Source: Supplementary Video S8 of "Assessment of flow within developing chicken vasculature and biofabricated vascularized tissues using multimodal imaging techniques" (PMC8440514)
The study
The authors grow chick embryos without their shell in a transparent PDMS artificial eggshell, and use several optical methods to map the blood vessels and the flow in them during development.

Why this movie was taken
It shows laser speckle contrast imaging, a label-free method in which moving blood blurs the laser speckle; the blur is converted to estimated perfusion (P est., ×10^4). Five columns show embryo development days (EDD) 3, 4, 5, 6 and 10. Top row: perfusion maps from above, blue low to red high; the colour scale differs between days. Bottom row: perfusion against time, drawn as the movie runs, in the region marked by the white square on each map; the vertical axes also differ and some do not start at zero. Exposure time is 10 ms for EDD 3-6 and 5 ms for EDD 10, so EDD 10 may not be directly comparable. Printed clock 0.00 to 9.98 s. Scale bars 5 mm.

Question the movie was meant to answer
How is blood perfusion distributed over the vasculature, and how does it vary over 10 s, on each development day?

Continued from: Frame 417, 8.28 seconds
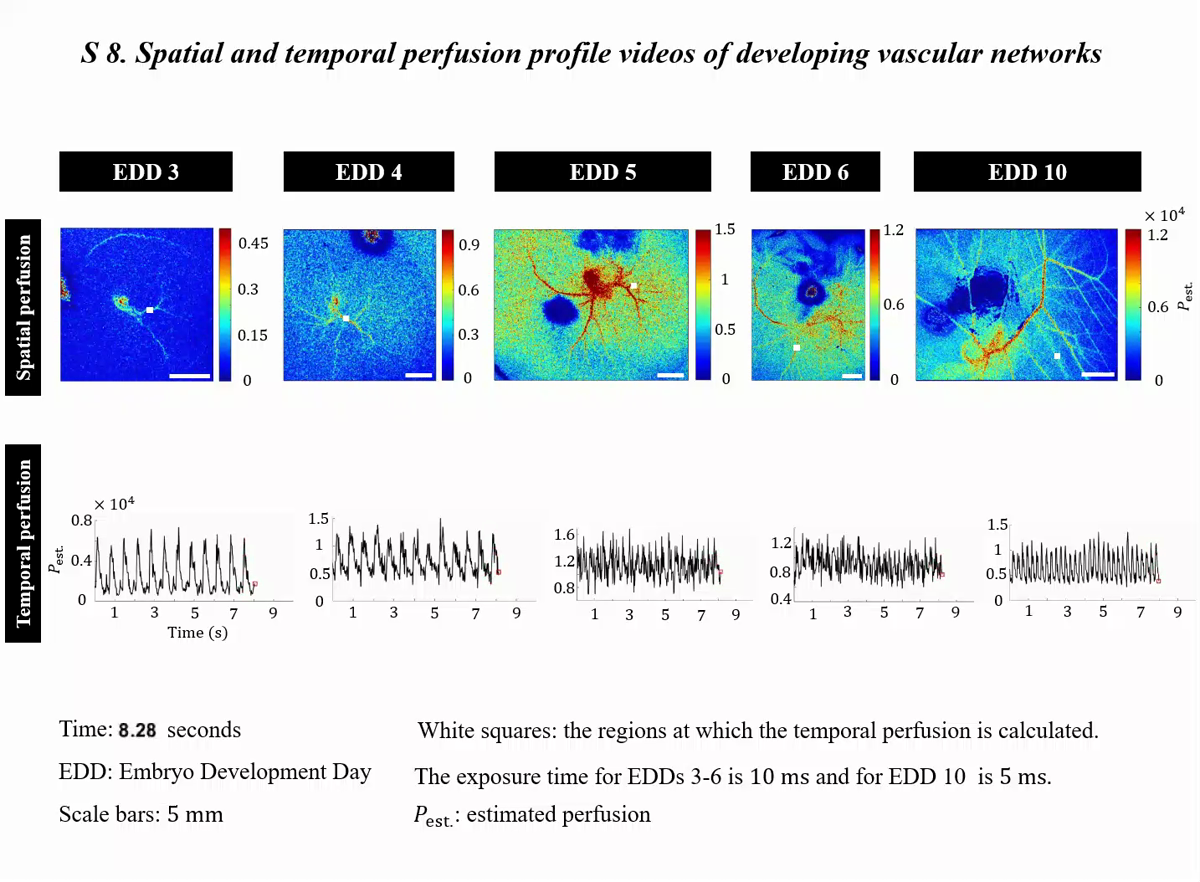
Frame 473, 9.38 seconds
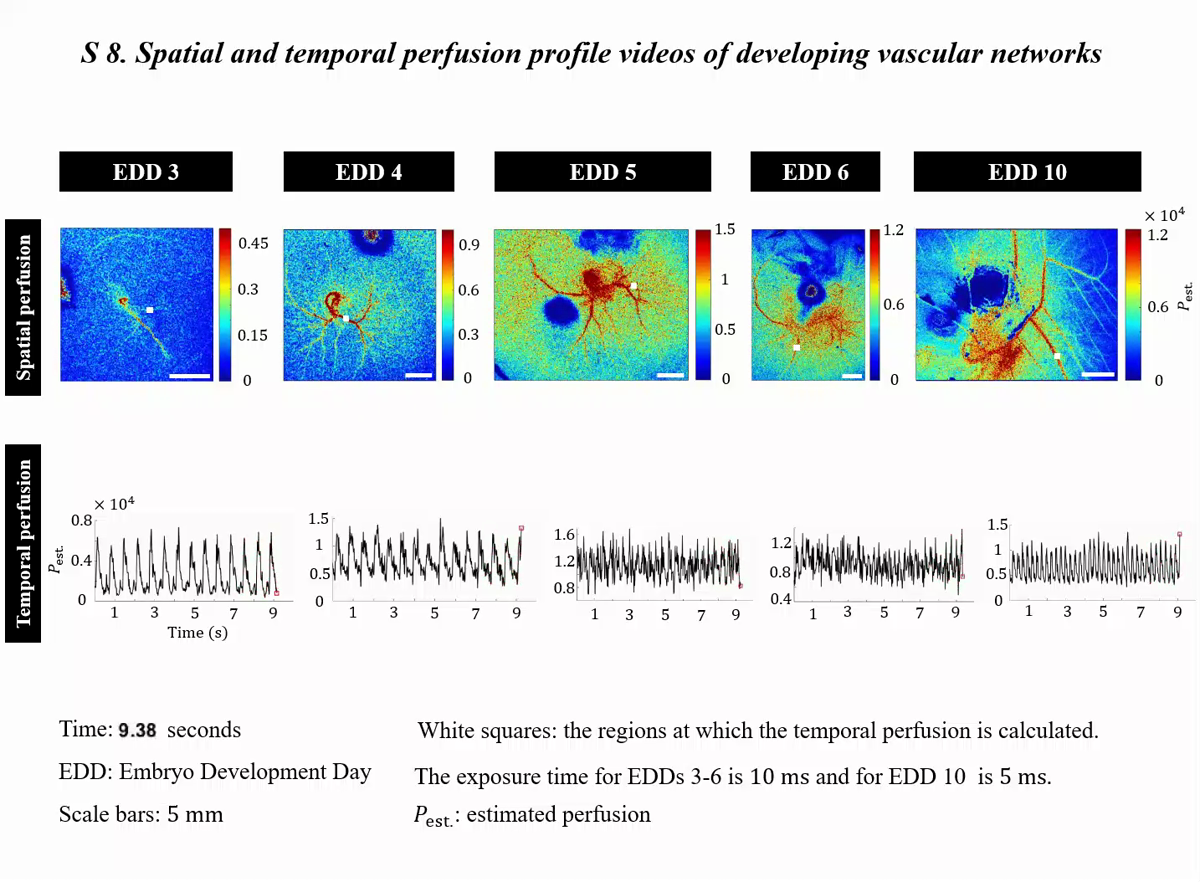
The EDD 4 heart's pulse is now caught on its way outward. The curved channel is already strong at 9.22 s while the outer branches are still quiet and the sampled site sits near its trough. By 9.38 s the branches have filled and the site has jumped to about 1.35 ×10⁴, so I was wrong that channel and branches light up almost together. A pressure pulse travelling through soft young arteries could explain the lag, though the curve may also include the ejecting heart. Ejections begin at 8.58 and 9.22 s, 0.64 s apart, so the rate is still about 94 per minute.

At EDD 3, the slender vessel and marginal arc again appear together after the arteries empty (8.82 s). The EDD 5 trunks surge every 0.36-0.38 s.

At EDD 10 the patch below the dark body region is bright at 9.22 s, between arterial surges. A broader glow starts at 9.34-9.36 s, just before the next surge, and spreads by 9.38 s. This resembles the 7.52 s episode, so movement probably recurs; spontaneous embryo and amnion movements are known at this age. The sampled peak, about 1.35 ×10⁴, may be inflated.

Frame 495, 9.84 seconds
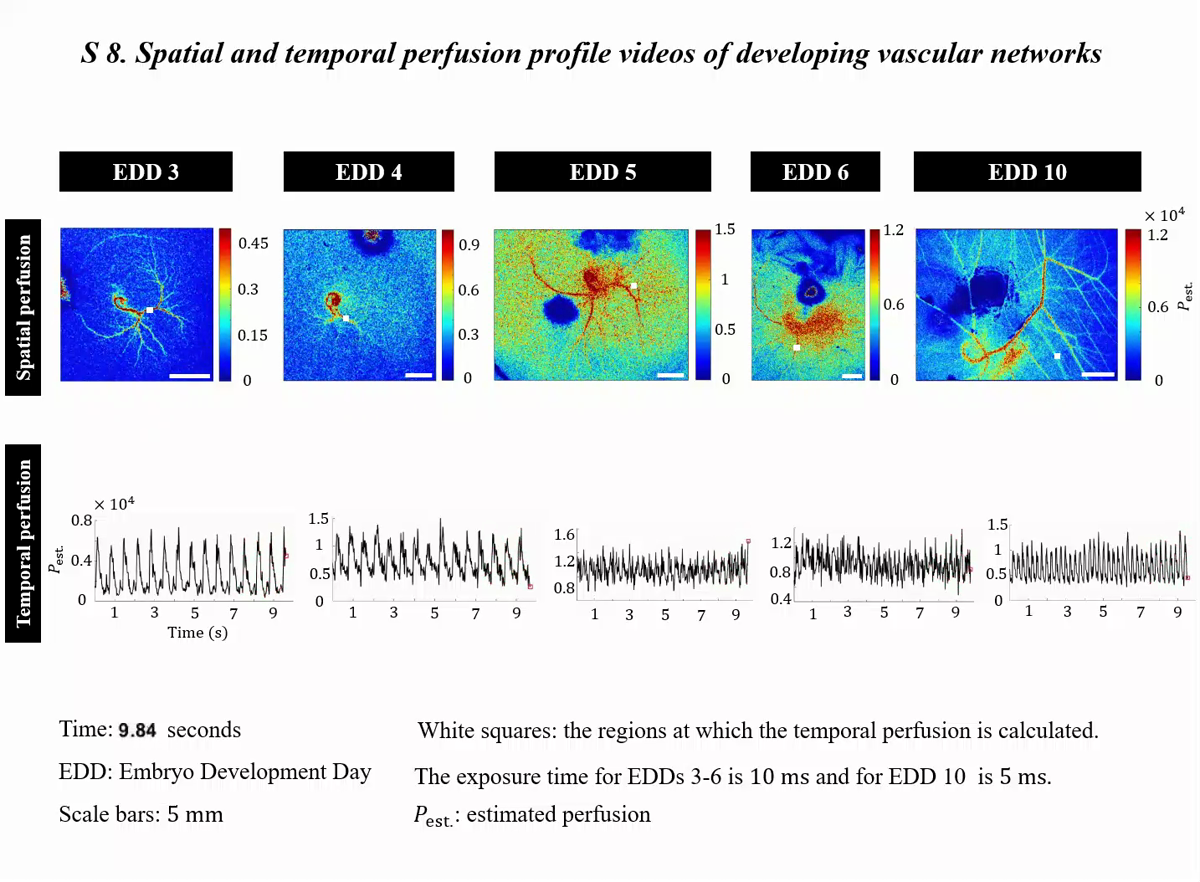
The hearts go through one more cycle, and at EDD 4 the outward lag of the pulse repeats. Its arteries empty to fine radial vessels, a compact focus re-activates by 9.76 s, and at 9.84 s the curved channel is strong while the outer branches are silent and the sampled site is at its trough. This supports a travelling pulse or an ejecting heart within the curve.

At EDD 3 the slender vessel weakens before the arteries fill at 9.68-9.70 s. Near and outer branches then rise and fall together within the frame spacing, so no outward delay is resolved at this age.

EDD 5's trunks fall almost silent, its focus recovers, and they surge about 0.38 s after the last beat. Its curve has been redrawn under unchanged axis labels, so absolute values are unreliable. EDD 6's branches surge, then retreat to the patch at the probable embryo.

At EDD 10 the tissue glow shrinks across a further arterial surge, leaving the looping vessel clear, as after earlier movements.

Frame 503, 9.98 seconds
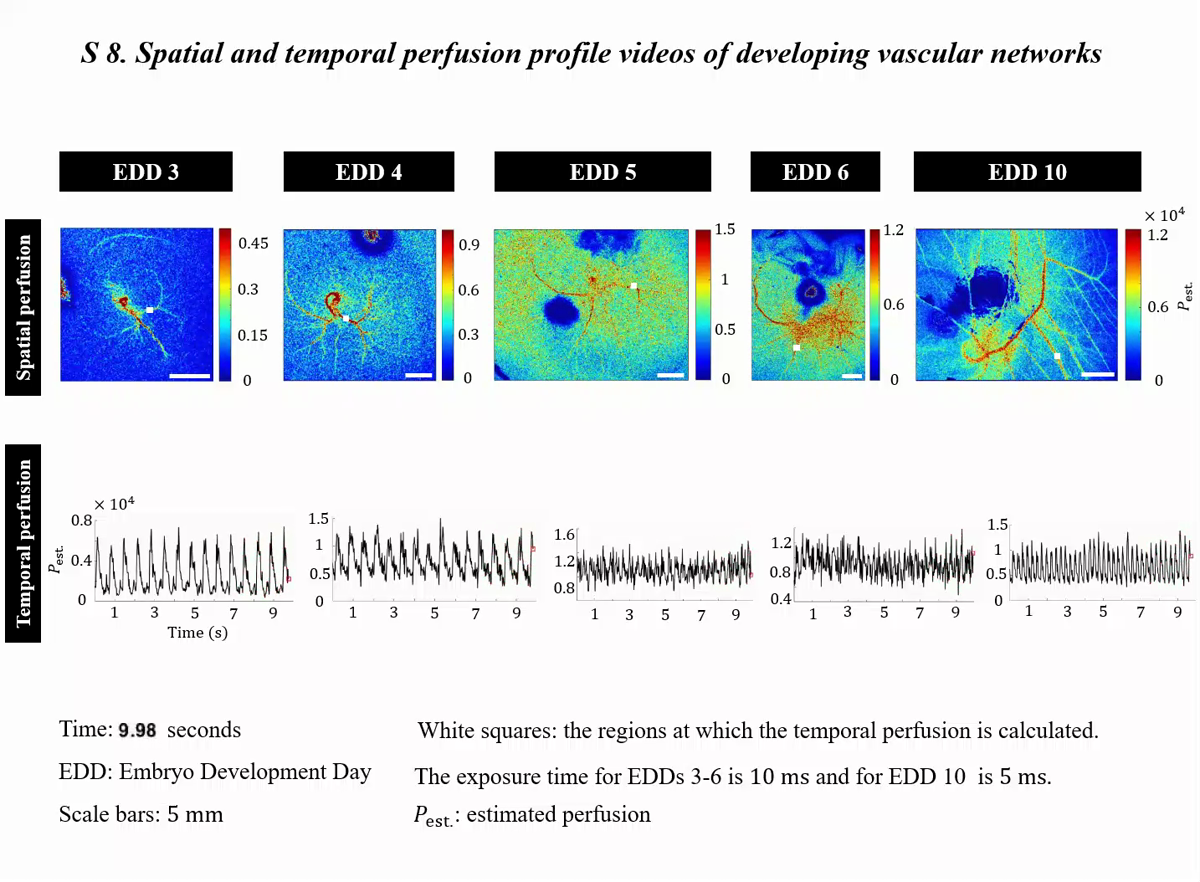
The hearts finish the recording in mid-beat, and EDD 4 now shows the full outward step. Its curved channel, active alone at 9.84 s, is followed by filled outer branches by about 9.90 s, and the sampled site peaks and then eases to roughly 0.95 ×10⁴. A lag near 0.04-0.06 s fits a pressure pulse spreading through the arteries, although the ejecting heart may still contribute to the curve.

At EDD 3 the arteries empty and the slender vessel becomes the strongest path, again fitting venous return. The EDD 5 trunks fade within 0.1 s. At EDD 6 the patch leads, then the branching tree and curved vessel surge together and ebb, as arteries would.

At EDD 10 the straight trunk and sampled branch surge by 9.90-9.94 s, and tissue signal rises and falls with them. Pulse-driven tissue motion therefore probably adds to the slower independent movements. The looping vessel pulses with them, more shallowly, beside its fixed near-zero strip.

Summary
In each embryo the heart ejects blood into arteries that feed an extra-embryonic capillary bed, and veins return it. The embryos are different ages recorded separately, so each is followed only over about ten seconds. At EDD 3 and 4 the cycle takes 0.67 and 0.64 s. A central focus, probably the heart, brightens before the curved channel and arterial branches fill, clearly at EDD 4 and weakly at EDD 3, where it flares again as the arteries empty (EDD 3 ejecting at 5.08 and 7.76 s). Slender vessels, probably veins, then stand out (EDD 3 at 2.04 and 9.98 s). EDD 4 shows the pulse reaching outer branches about 0.04-0.06 s after the channel (9.84-9.90 s). At EDD 5 the focus precedes the trunks every 0.37 s (focus alone at 7.76 s). At EDD 6 a patch at the probable embryo precedes branch surges every 0.29 s. At EDD 10 the straight trunk and sampled branch, probably arterial, surge every 0.26 s; a looping, probably venous vessel pulses in step with them but far more shallowly. Signal between vessels spread there near 0.5, 4.60, 7.76 and 9.38 s, probably partly from movement.

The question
The movie answers it partly. It clearly shows perfusion concentrated in the heart region and main vessels, and pulsing with each beat at every age. EDD 3 swings most deeply in proportion, from about 0.1 to 0.7 ×10⁴ (trace at 9.98 s). EDD 4 and 10 pulse clearly; EDD 5 and 6 traces are noisier over a raised baseline, although their mapped trunks pulse cleanly. Distribution changes within a beat: compare EDD 3 at 2.04 and 5.08 s, or EDD 5 at 0.00 and 7.76 s. Magnitudes cannot be ranked by age: sites and scales differ, EDD 10 has another exposure, and some curves were redrawn. Frame-to-frame flicker affects the whole EDD 3 and 4 fields, tissue motion distorts the EDD 10 map (7.76 s), and a fixed strip beside its looping vessel reads near zero. The round dark spots at EDD 3-6 are probably reflections. Flow direction is not shown.

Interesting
EDD 3 and 4 beat at about 90 per minute, EDD 5 at 160, EDD 6 at 210 and EDD 10 at 235. The young values look low: about 150 per minute is typical near day 3 (PMC3402486) and a cycle near 0.43 s near day 4 (PMC1480523), so cooling may contribute. I am confident of the difference, not its cause. Recording the same embryos daily at controlled temperature would test it.

At EDD 3 the slender vessel and the focus are strongest together about 0.3 s after ejection starts, and the vessel nearly vanishes as the next ejection begins (5.62-5.66 and 7.68 s), just after a small rise in the focus. EDD 4's radial vessels also dip then. This fits passive filling followed by an atrial contraction that briefly halts inflow; both filling phases are known in chick (PMC1480523). I am fairly sure of the order, less of the cause. Doppler OCT of that vessel with simultaneous heart imaging would show direction and chamber timing.

At EDD 10 signal between vessels spreads and fades over several beats (7.52-8.28 s), suggesting spontaneous embryo or amnion movement, with a smaller pulse-driven part. I am fairly sure motion contributes: the study's brightfield video shows an embryo of this age shifting. Bright-field tracking alongside speckle, with and without a movement blocker, would separate it from capillary flow.

